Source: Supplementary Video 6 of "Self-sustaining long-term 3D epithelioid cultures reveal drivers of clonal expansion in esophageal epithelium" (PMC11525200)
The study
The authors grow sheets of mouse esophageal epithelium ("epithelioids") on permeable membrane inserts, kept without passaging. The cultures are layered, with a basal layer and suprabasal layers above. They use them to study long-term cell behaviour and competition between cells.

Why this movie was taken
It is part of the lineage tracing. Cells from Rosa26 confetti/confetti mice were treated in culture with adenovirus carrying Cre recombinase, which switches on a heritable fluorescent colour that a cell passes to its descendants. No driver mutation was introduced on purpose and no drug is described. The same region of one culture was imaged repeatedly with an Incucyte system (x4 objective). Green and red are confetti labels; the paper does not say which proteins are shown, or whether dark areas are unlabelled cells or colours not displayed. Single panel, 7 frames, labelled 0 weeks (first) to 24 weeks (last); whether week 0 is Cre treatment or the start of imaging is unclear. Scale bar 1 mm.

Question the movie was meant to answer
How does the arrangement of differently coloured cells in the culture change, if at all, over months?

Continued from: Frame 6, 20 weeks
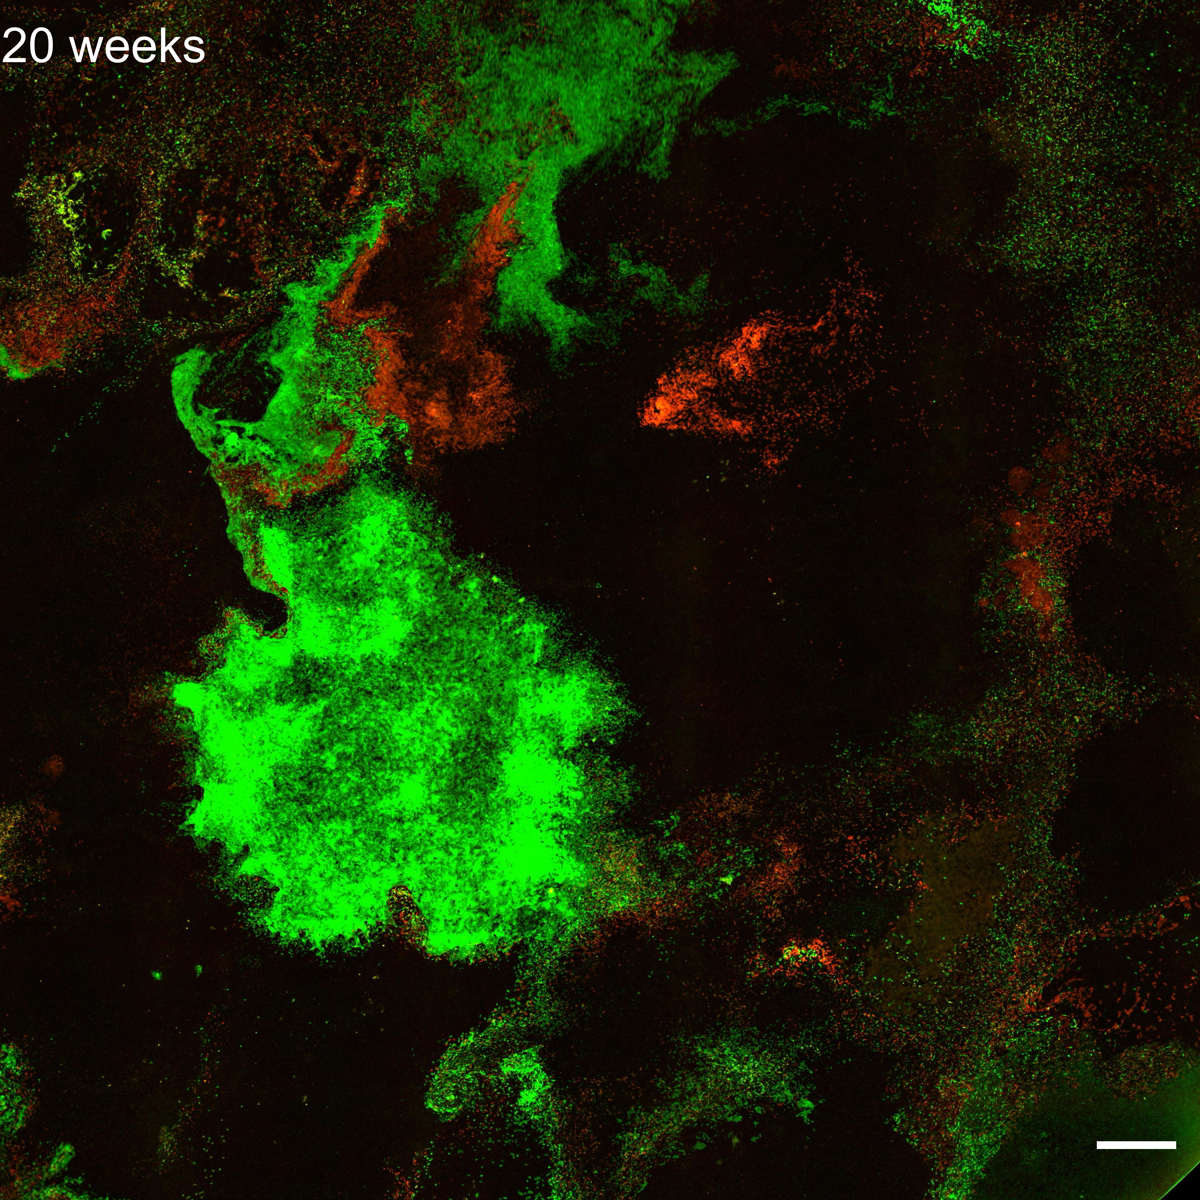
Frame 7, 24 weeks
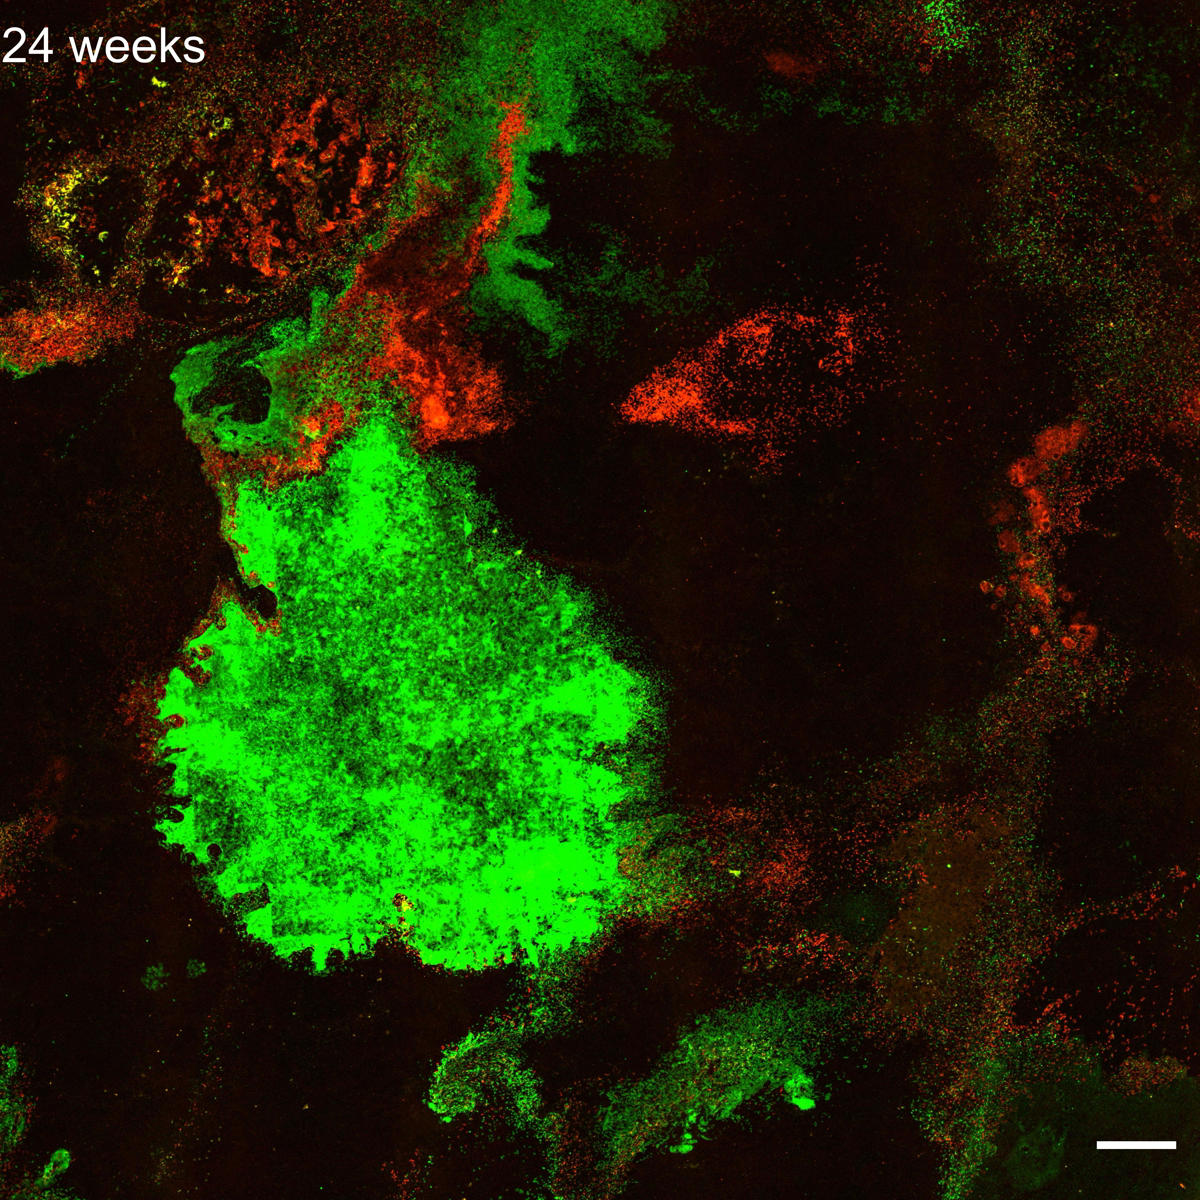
The dominant lineage is still gaining ground, but its front is now slowing: the territory has grown from about 5.9 by 6.2 mm to 6.4 by 7.4 mm, roughly 1.3-fold in area, to 31 mm². Its margins advanced only about 0.4 mm per side on average, half the previous rate, which weakens my constant-speed idea. Its neighbours may now be fitter or more compressed, or its own advantage may be fading.

It gained most toward the upper cluster, while its left and lower margins moved little and broke into short lobes around bays, some holding other-label cells. Such interlocking suggests local resistance, with the lower notch shrinking as the lobes close around it. The opposite side still looks infiltrative.

Other lineages also win locally. In the upper cluster, other-label cells occupy former same-label ground. Beyond it, faint clumps of the other label already there at week 20 have become brighter and more extensive; that label is displayed more brightly overall now, but these clumps gained more than its other patches did. The territory above has lost ground to the dark region along a lobed edge, about 1 mm in places, supporting a competitive, undisplayed population there. After 24 weeks, the sheet remains a dynamic, unevenly contested mosaic.

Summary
The epithelioid is a self-renewing keratinocyte sheet in which dividing basal cells compete for limited area while differentiated progeny leave. Each confetti label is inherited, so the changing mosaic records which lineages persist.

At 0 weeks the labels were finely intermingled. By 4 weeks they had coarsened into patches and streaks, and by 8 weeks into fewer territories, strands and spirals, probably through clone loss, growth, like-label merging and collective flow. Between 8 and 16 weeks most scattered labelled cells disappeared from central areas that became largely dark, probably occupied by undisplayed lineages, while peripheral mixed regions kept most of theirs. One compact patch apparently became a territory of about 6 mm² at 12 weeks, 12 at 16, 24 at 20 and 31 at 24, so it nearly doubled in each of two intervals and slowed at the end. Such uneven growth fits an advantage better than equal competition alone, but its cause is unseen; merging with visible same-label ground explains only about a tenth of the gain after 12 weeks, though it may have mattered more before. Other territories shifted, fragmented, were invaded or, like the large dim one, grew and then lost ground, and some regions stayed finely mixed throughout.

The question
Yes, the arrangement changes profoundly: a fine mosaic becomes a few large territories, broad dark regions and residual mixed zones. The movie answers this descriptive question clearly. The 0 and 8 week frames show the early coarsening, 8 and 12 the major restructuring, and 12 to 24 the continued expansion of one territory alongside local losses and gains.

It answers only partly why this happens. Four-week gaps make some patch identities uncertain, same-label patches can fuse, and dark areas are ambiguous. Division, differentiation and shedding were not resolved, and one region of one culture cannot separate drift, selection and flow or show how typical this outcome is.

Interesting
1. Spirals and thin strands are prominent at 8 and 12 weeks but rare by 20 and 24. The sheet may flow early and become less mobile later, though replacement could also erase spirals. Moderate confidence in the pattern, low in the cause. Hourly tracking of nuclei at several culture ages would test it.

2. The dominant territory has a lobed, slow margin on one side and a diffuse, advancing margin on the other at 24 weeks. Its neighbours may differ in competitiveness, adhesion or stiffness. Fairly confident in the asymmetry. Imaging all confetti labels, sequencing microdissected cells from each border and remixing isolated lineages would test this.

3. An isolated other-label patch, compact with scattered cells at 12 weeks, looks like an open ring around a sparse interior by 24, while the area it spans roughly doubled. An undisplayed lineage may be expanding inside it, or central labelled cells may have differentiated away. Low confidence. Confocal stacks with all labels, basal markers and EdU would distinguish these.

